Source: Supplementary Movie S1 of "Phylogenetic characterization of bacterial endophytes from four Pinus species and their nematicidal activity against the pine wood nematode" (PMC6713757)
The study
The authors isolate bacteria living inside the needles, stems and roots of pine trees in Korea, and test in vitro whether ethyl acetate extracts of their cultures affect eggs, L3/L4 juveniles and adults of the pine wood nematode Bursaphelenchus xylophilus.

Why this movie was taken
It is control 1 of the egg test, eggs in water with no extract, solvent or nematicide. Companion movies show eggs in solvent (3% DMSO in methanol), abamectin (positive control) or a bacterial extract. In the assay about 100 eggs were placed in each treatment and read after 24 h; the paper says its pictures were taken at 24 h, but it is not stated exactly when this clip was recorded. Single greyscale transmitted-light view, no fluorescent marker. 7 frames; the printed clock runs from 00:00 to 00:06 s, read here as minutes:seconds, so about 1 s apart. Scale bar 100 µm.

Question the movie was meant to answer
What state are the eggs in when kept in water only, and is there any movement of the embryos inside them?

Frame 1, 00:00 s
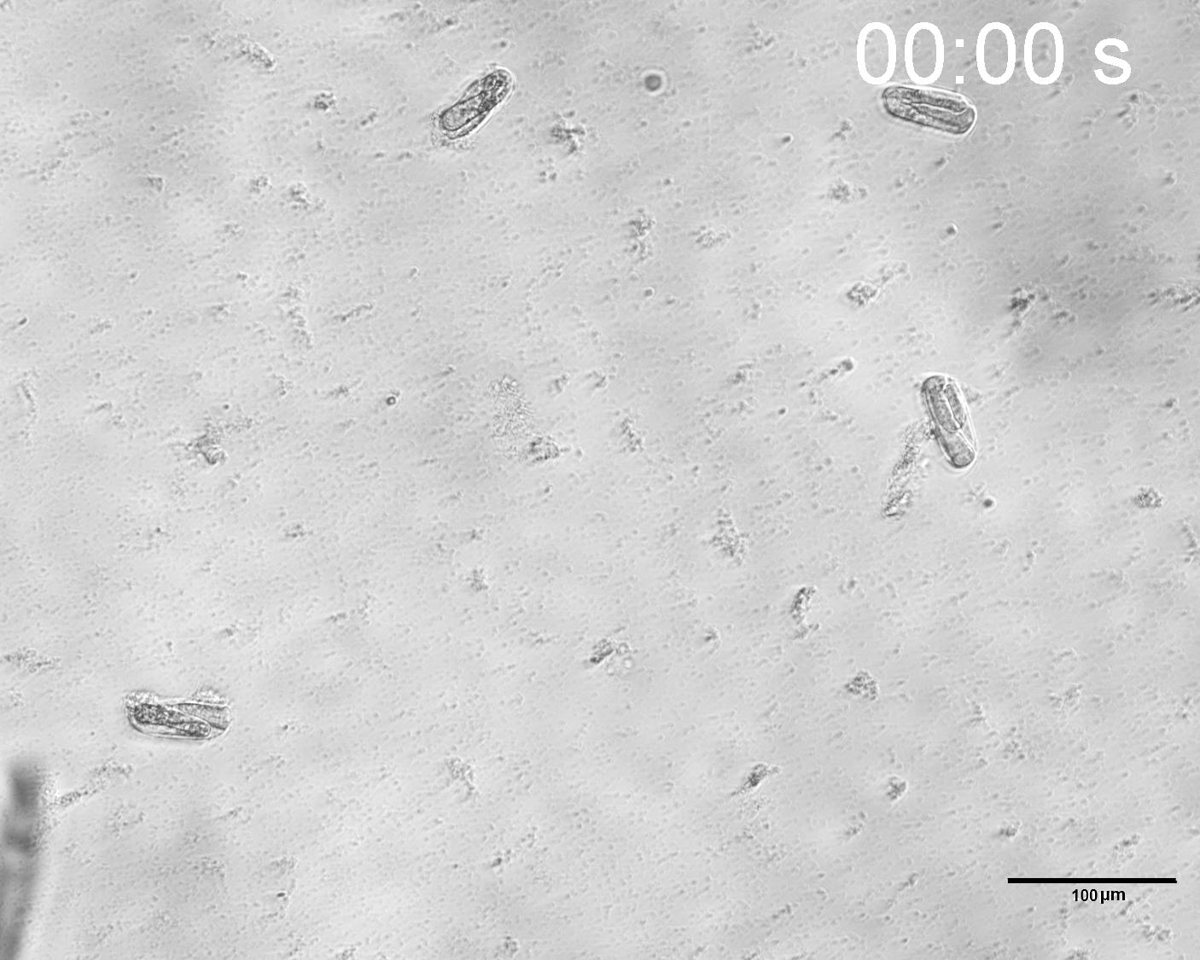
Four eggs of the pine wood nematode lie in plain water, and the embryos inside have probably passed cleavage and become worm-shaped. Each egg is roughly 50–60 µm long. Inside the shells are elongated bodies with lengthwise or slanting boundaries, not clusters of round blastomeres. The egg nearest the blurred object shows this best: a granular, round-ended length of body lies against a paler one, as expected of a worm folded to fit its shell. The grains are probably stored lipid and yolk, much of it in the gut.

In nematodes generally, a chitin-containing shell with an inner permeability barrier protects the embryo and limits what chemicals reach it. Once body-wall muscle works, the elongated embryo bends and turns. In this species, the first moult happens inside the egg and a second-stage juvenile hatches.

This water control sets the baseline for judging the solvent, abamectin and bacterial extracts. The shells appear mostly intact and the contents organised, which fits healthy late development, but a still cannot show that the embryos are alive or moving. The blurred, elongated body at the field edge is probably a nematode out of the focal plane, perhaps a hatched juvenile, though its identity and origin are uncertain.

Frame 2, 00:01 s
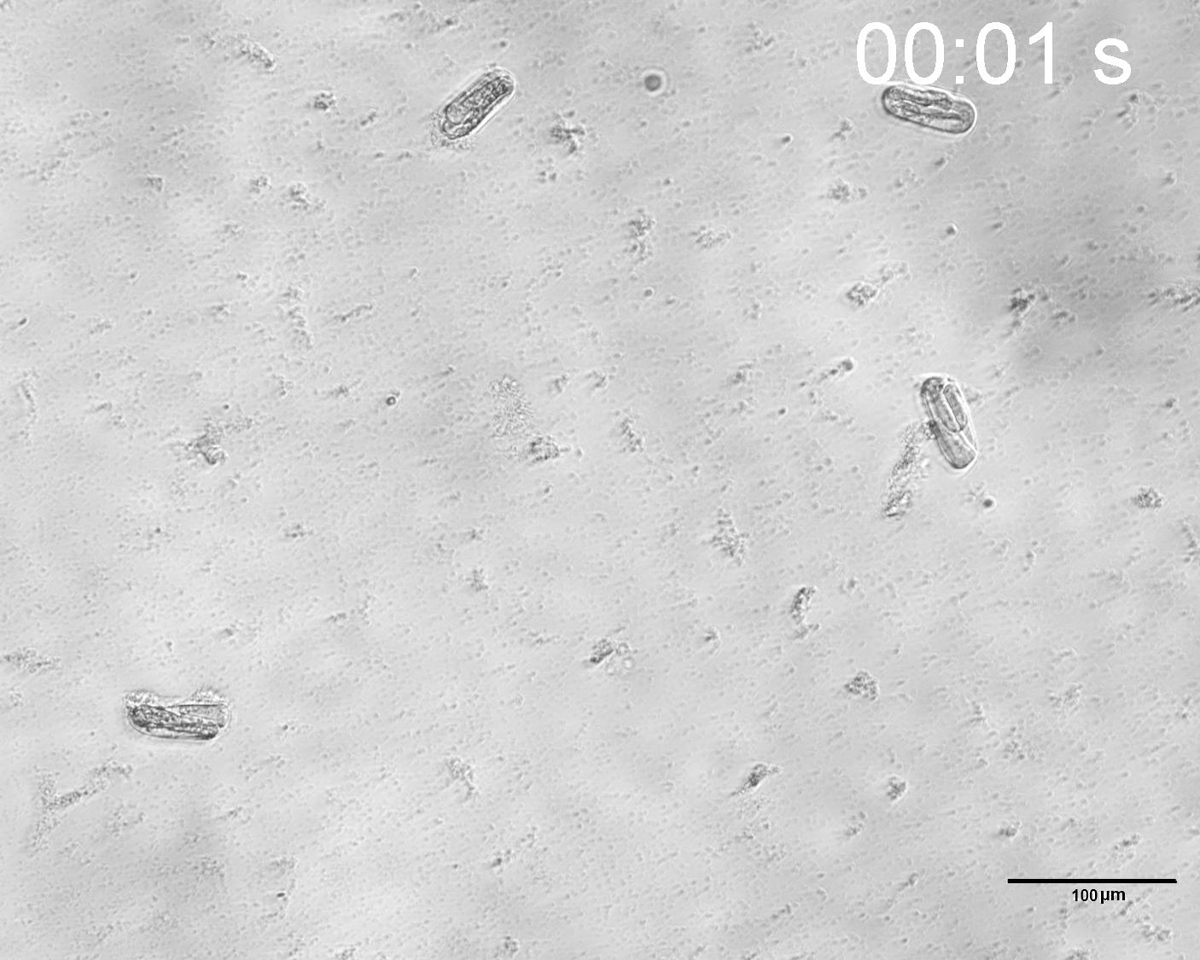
The embryos are alive and moving inside their shells, which is what still frames could not show. In the egg nearest the departed worm, the granular, round-ended length of body has slid about 5 µm along the lower shell wall toward the far end, and its boundary with the paler length has shifted. The embryo beneath the clock changes most, its folds rearranging along nearly the whole egg, and the upper egg away from the clock changes almost as much. The egg beside the debris strand changes least. Shells and neighbouring debris stay in place, so drift or refocusing does not explain this, and Brownian motion would not shift whole body lengths in a second.

The likely driver is body-wall muscle: in other nematodes, opposed dorsal and ventral contractions bend and roll the folded embryo. No shell has opened, so this is movement before hatching.

The blurred body has left the field within a second past undisturbed debris, supporting a swimming nematode; its stage remains unknown.

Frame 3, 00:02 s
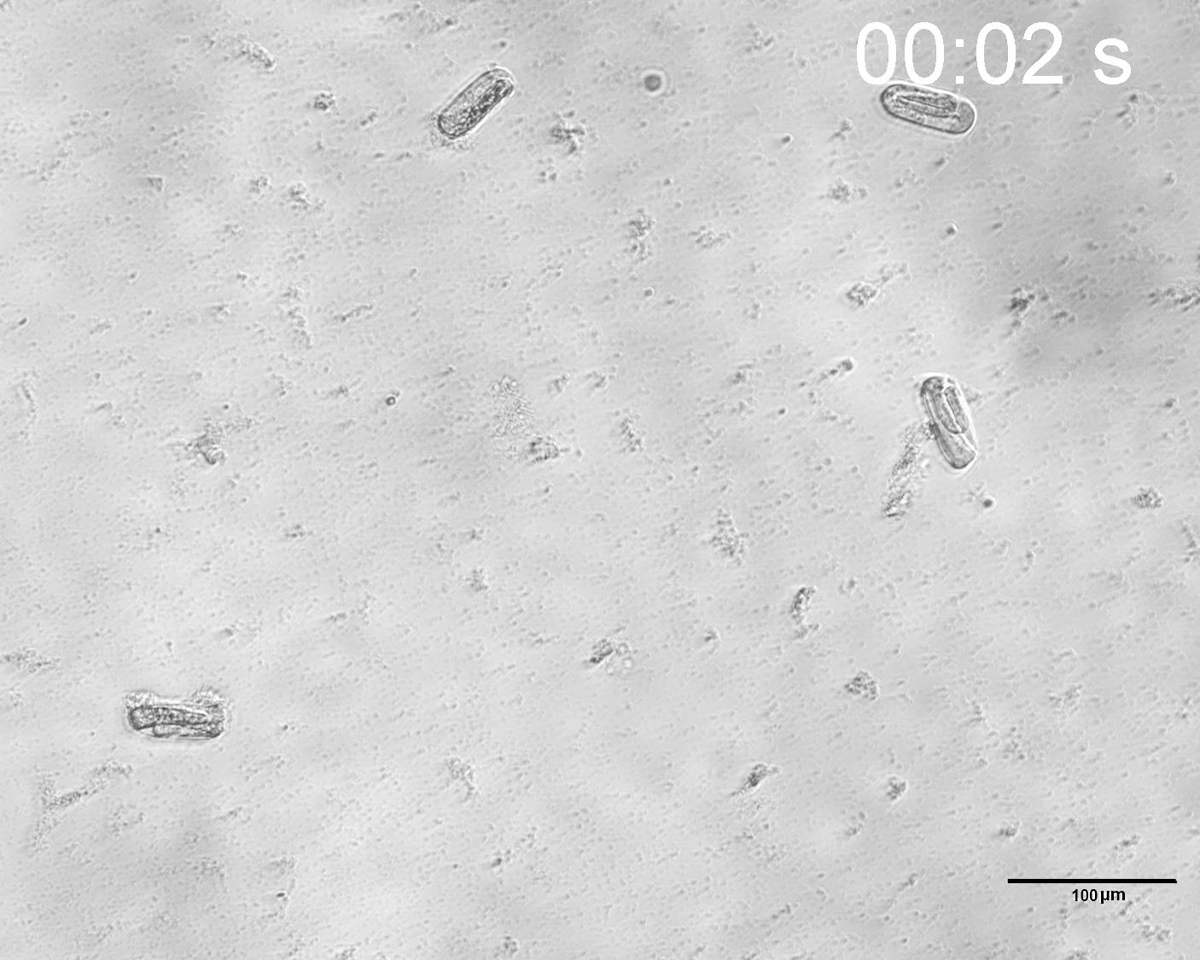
The embryos keep moving a second later, so the earlier shift was part of continuing activity and not a single twitch. The egg nearest where the worm left and the upper egg away from the clock change most. In the first, the body lengths have rearranged, and a pale, rounded end or bend now lies against the lower shell wall beneath a granular length. The pale part has its own outline, so it is more likely a granule-poor stretch of body than a pocket of fluid. In the related cyst nematode Heterodera glycines, the light zone of the late embryo is thought to be the front end and the dark zone the future intestine (PMC5225516).

In the upper egg away from the clock, the pale loop has slid down to fill the lower end of the shell, and a dark granular band now runs along one side, as if the body had rolled or slid and brought its gut into view. The folds also shift in the egg beneath the clock, while the egg beside the debris strand changes only slightly.

Each embryo moves differently while the shells and debris keep their places, which points to self-generated muscle contraction, probably in irregular bouts. The shells remain closed, so there is no sign of hatching.

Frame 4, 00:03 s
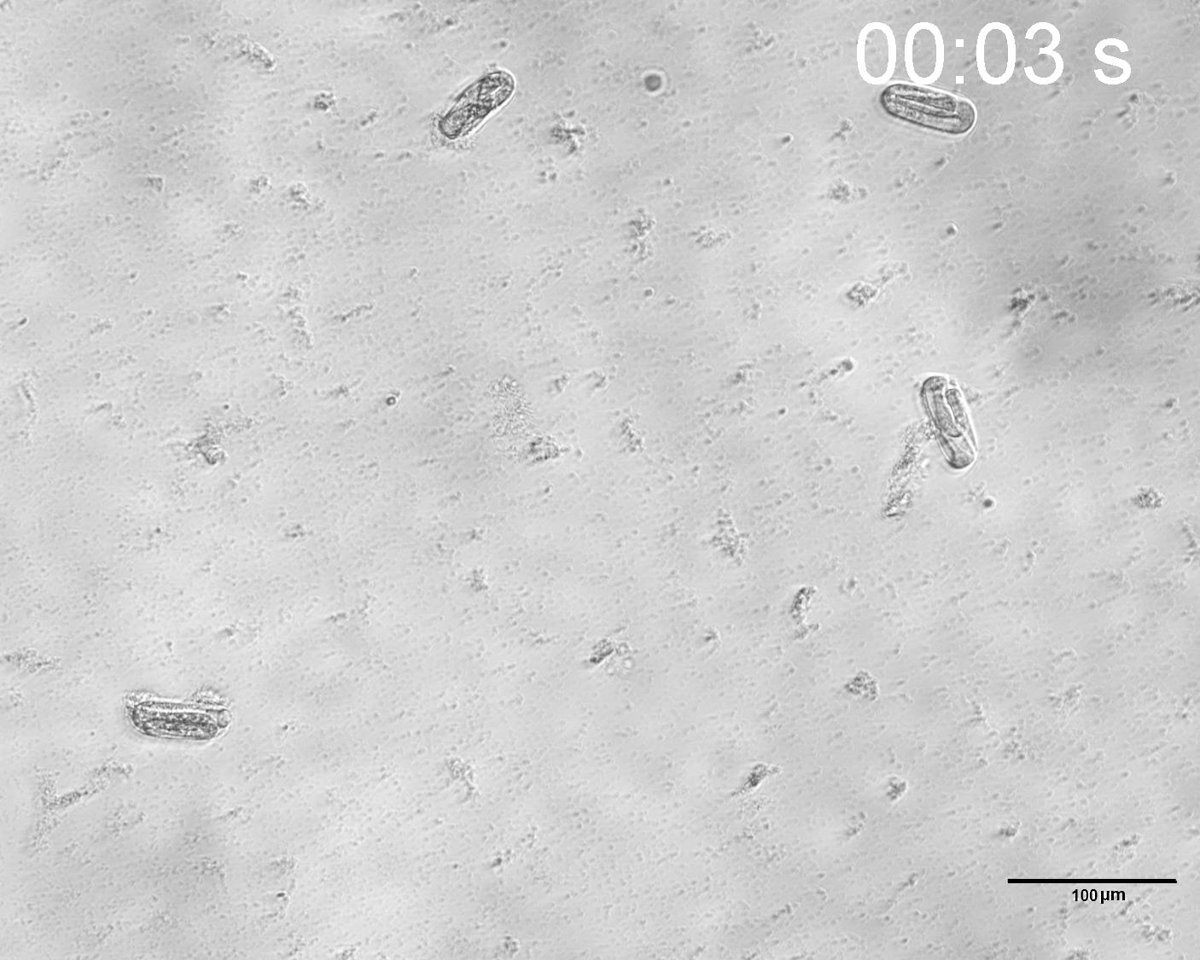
All four embryos are still moving, so the activity has now lasted through three successive intervals. The upper egg away from the clock changes most: its single granular band has become a crossed, mottled pattern, as if the body were rolling or its loops were crossing. In the egg near where the worm left, the pale end is no longer distinct at the lower shell wall. Two granular lengths now lie stacked there in parallel beneath a paler one, and a small pale, rounded end has appeared at the far tip of the shell. Such a quick change suggests that the body slides or rolls lengthwise within its folds.

The egg beside the debris strand, which had changed little, now shows a clearer shift: its inner loop has bent and the folds below it have realigned. The egg beneath the clock changes least and is almost still. Activity thus rises and falls separately in each egg, as expected if each embryo's own neuromuscular system drives its body-wall muscle. Nerve control is inferred; in C. elegans, late embryonic movement needs synaptic transmission but the earliest flipping does not (PMC9448323). No embryo has emerged.

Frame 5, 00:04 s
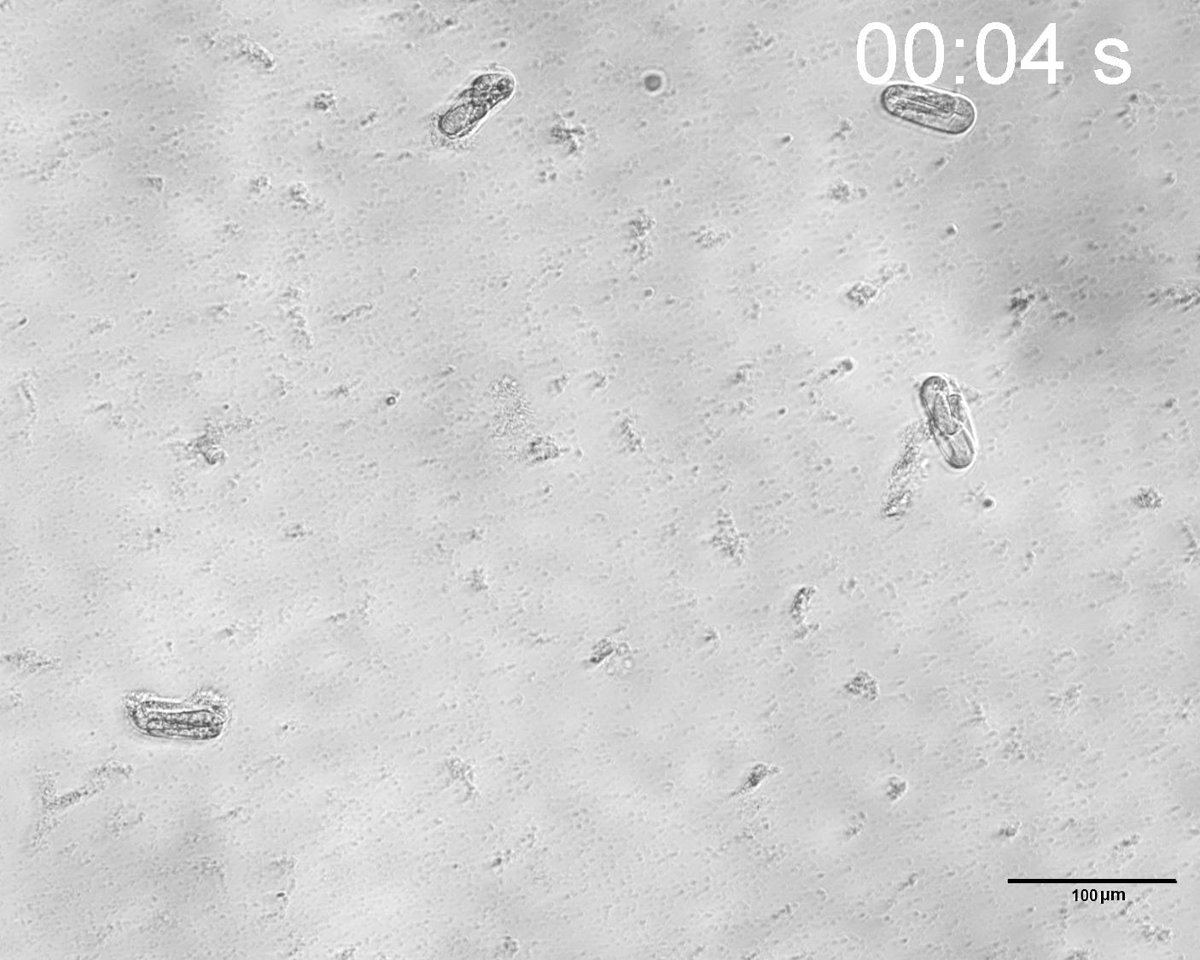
The embryos are still turning inside closed shells, and the animal in the upper egg away from the clock again rearranges most. Its crossed, mottled pattern has separated into a dark granular mass at the upper end and a paler, rounded length at the lower end. The pale loop seen there earlier has thus returned, which suggests that the embryo rolls or slides back and forth and does not progress steadily in one direction. If the grains are gut stores, this shift carries the gut-rich part of the body toward the other end.

The egg beside the debris strand makes its largest change so far: a blunt inner length has slid about 3–4 µm toward the lower end, and body boundaries now cross obliquely at mid-egg, probably as one length slides over another. The embryo beneath the clock, almost still a second ago, shifts its folds again, so that stillness was a pause. Near where the worm left, change is now the smallest of the four, and a pale rounded bend again lies by the lower wall close to where it was at 00:02. Such repeated, reversible bending fits alternating muscle contraction, though which muscles act cannot be seen.

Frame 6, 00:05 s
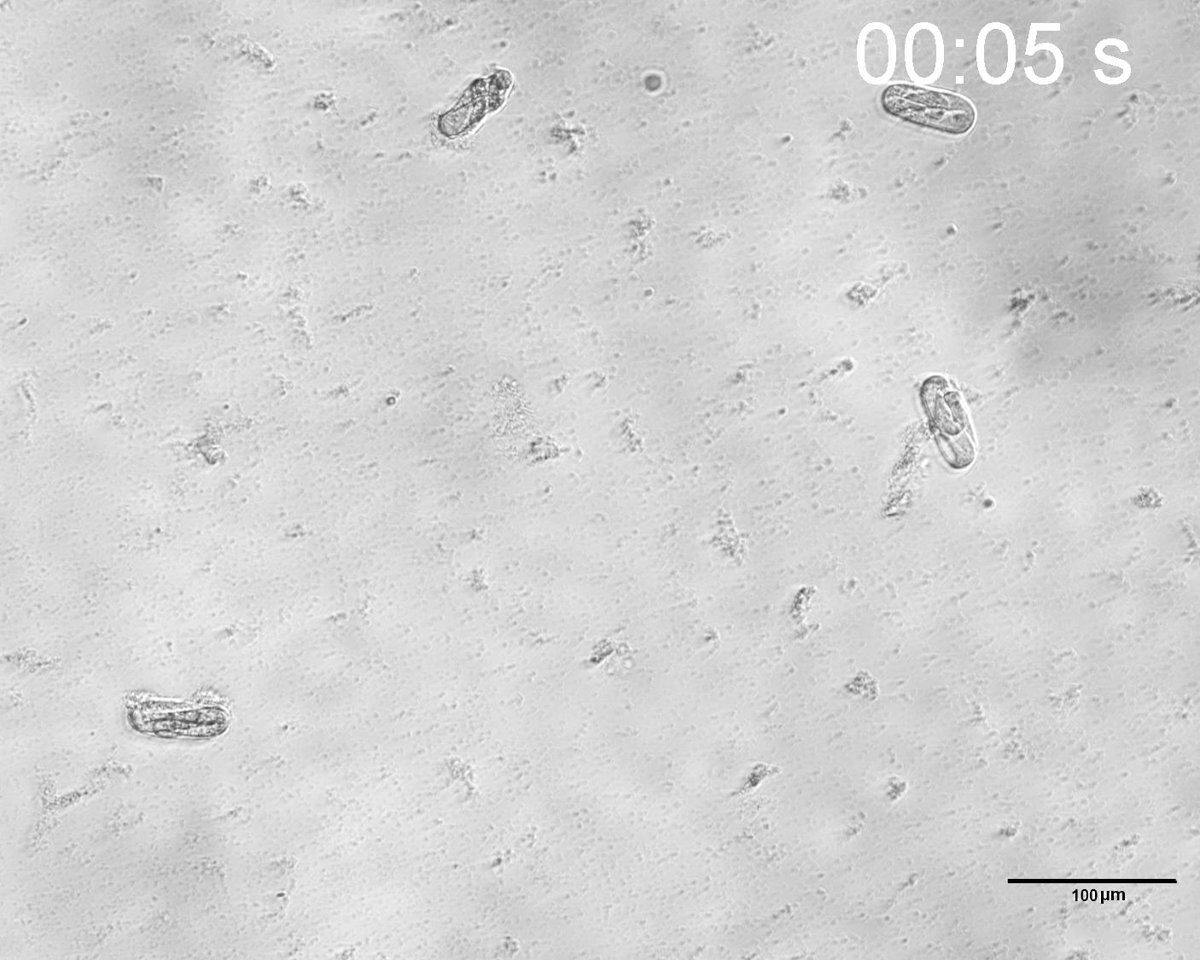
The embryo beneath the clock, which had resumed moving after its brief still spell, now makes the largest change of the four, so its stillness was a pause and not paralysis or death. Its nearly straight, lengthwise folds have become oblique, with small clear pockets opening between body lengths, probably shell fluid filling spaces as the animal bends. In the nematode Pristionchus pacificus, active unhatched juveniles likewise alternate rapid turns with short pauses (PMC4177371).

In the upper egg away from the clock, the granular half has become lobed, and the visible edge draws in by several micrometres on both sides near the upper end, while the far end stays pale. Either the body has bunched up by bending tightly and pulled away from a shell too faint to follow, or a thin shell is yielding to it.

In the egg beside the debris strand, the blunt inner length has slid back slightly toward the upper end and the other boundaries shift with it. Near where the worm left, the folds stay roughly parallel, but one length has pushed outward to fill the far end of the shell. The shells remain closed.

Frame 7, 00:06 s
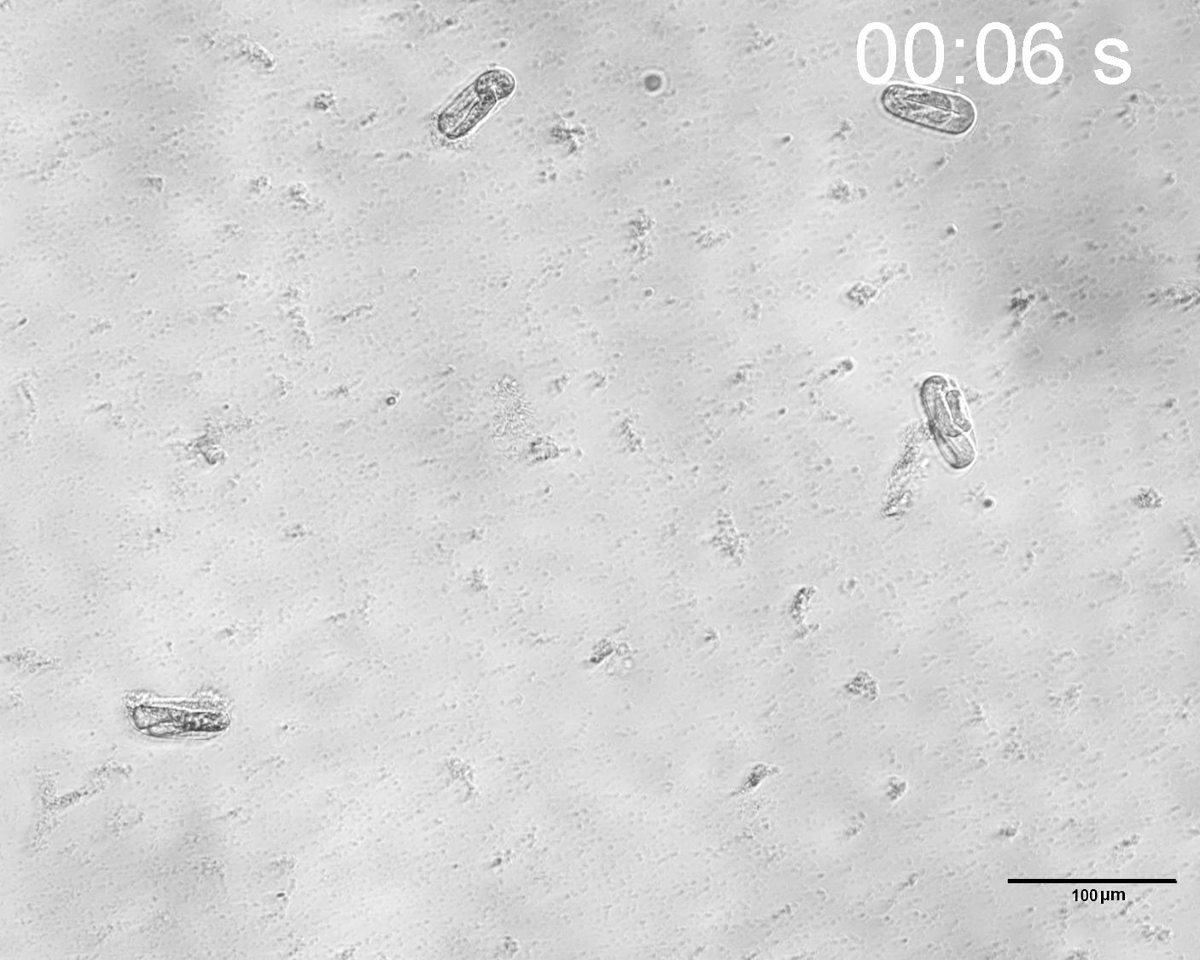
All four embryos are still bending inside closed shells as the clip ends, so in water alone they are alive and active, at a late stage before hatching. Near where the worm left, the embryo makes its largest change of the clip: the granular lengths that were spread along the egg have given way to a dark granular mass toward the far end and pale, outlined lengths at the other. Shifting the gut-like part along the shell within a second supports sliding or rolling of an intact body over any breakdown of the tissue. Beside the debris strand, the blunt inner length slides slightly farther back, with small shifts elsewhere. The embryo beneath the clock keeps changing its folds, two rounded lengths now ending side by side against a pale bend. In the remaining egg, the drawn-in edge has filled out again and a rounded granular bend occupies its upper end, so that change of outline was reversible.

Abamectin is known to open glutamate-gated chloride channels in nematodes and cause paralysis (PMC5533787), so lost movement would be a meaningful contrast if the drug crosses the shell. Four eggs over six seconds show viability, but not hatching rate. The authors report 100% hatching in water after 24 h, so these unhatched eggs were probably filmed earlier.

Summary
Each pine wood nematode egg holds a worm-shaped animal folded to fit its shell, and body-wall muscle probably bends and slides the folds against each other. A hatched second-stage juvenile of this species is about 186 µm long (PMC2771284), three times the length of these eggs, which explains the folding. At 00:00 all four eggs showed elongated bodies and no cleavage-stage cells, so muscle was probably already formed. By 00:01 body lengths had shifted, most in the egg beneath the clock, while shells and debris kept their places, and a blurred body, probably a swimming nematode, had left the field. From 00:01 to 00:04 the upper egg away from the clock rolled or slid reversibly, its pale and granular parts changing places. The egg beneath the clock was almost still only from 00:02 to 00:03, then moved again. The egg by the debris strand moved least at first and most from 00:03 to 00:04. The egg near where the worm left changed most from 00:05 to 00:06. All four were still moving at 00:06 and none hatched. At 25 °C eggs of this species reach the first juvenile stage at about 17 h, the second at 22 h and hatch at 25 h (PMC2771284), so these are probably within hours of hatching, but which stage they are in cannot be told.

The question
In water only, the four visible eggs are alive, late in development and unhatched, and the animals inside move. The movie answers the movement question clearly: every egg rearranges its folds repeatedly, while debris beside them does not change. It answers the state of the eggs only partly. Four of about 100 eggs over six seconds give no survival or hatching rate. The authors' caption reports 100% hatching after 24 h in water, so this clip of unhatched eggs was probably taken earlier, though its time is not stated.

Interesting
1. The four animals slow down and speed up out of step, which could mean each has its own motor rhythm. I am fairly sure of the asynchrony but not of any rhythm: in C. elegans a pause rhythm before hatching has a period of 25–50 s (PMC9448323), longer than this clip. Filming for several minutes, with stage markers, would show whether pauses change before hatching.

2. A still spell of a few seconds does not by itself mean arrest. In the solvent clip one of two eggs hardly moves for about three seconds and then rearranges. In the abamectin clip two of three eggs stay essentially still, but the third moves strongly before slowing. This could mean uneven drug entry, different stages or ordinary pauses. I am sure of the movement but not its cause. Long recordings of many staged eggs, with a permeability dye, would separate these.

3. The visible edge of the upper egg away from the clock draws in near its upper end at 00:05 and is smooth again at 00:06. A thin shell may be yielding to the animal, or the body may be pulling away from a shell too faint to see. My confidence in the reversible change of outline is moderate, and in a flexible shell low. Outline tracking at higher magnification, with the shell stained, would test it.

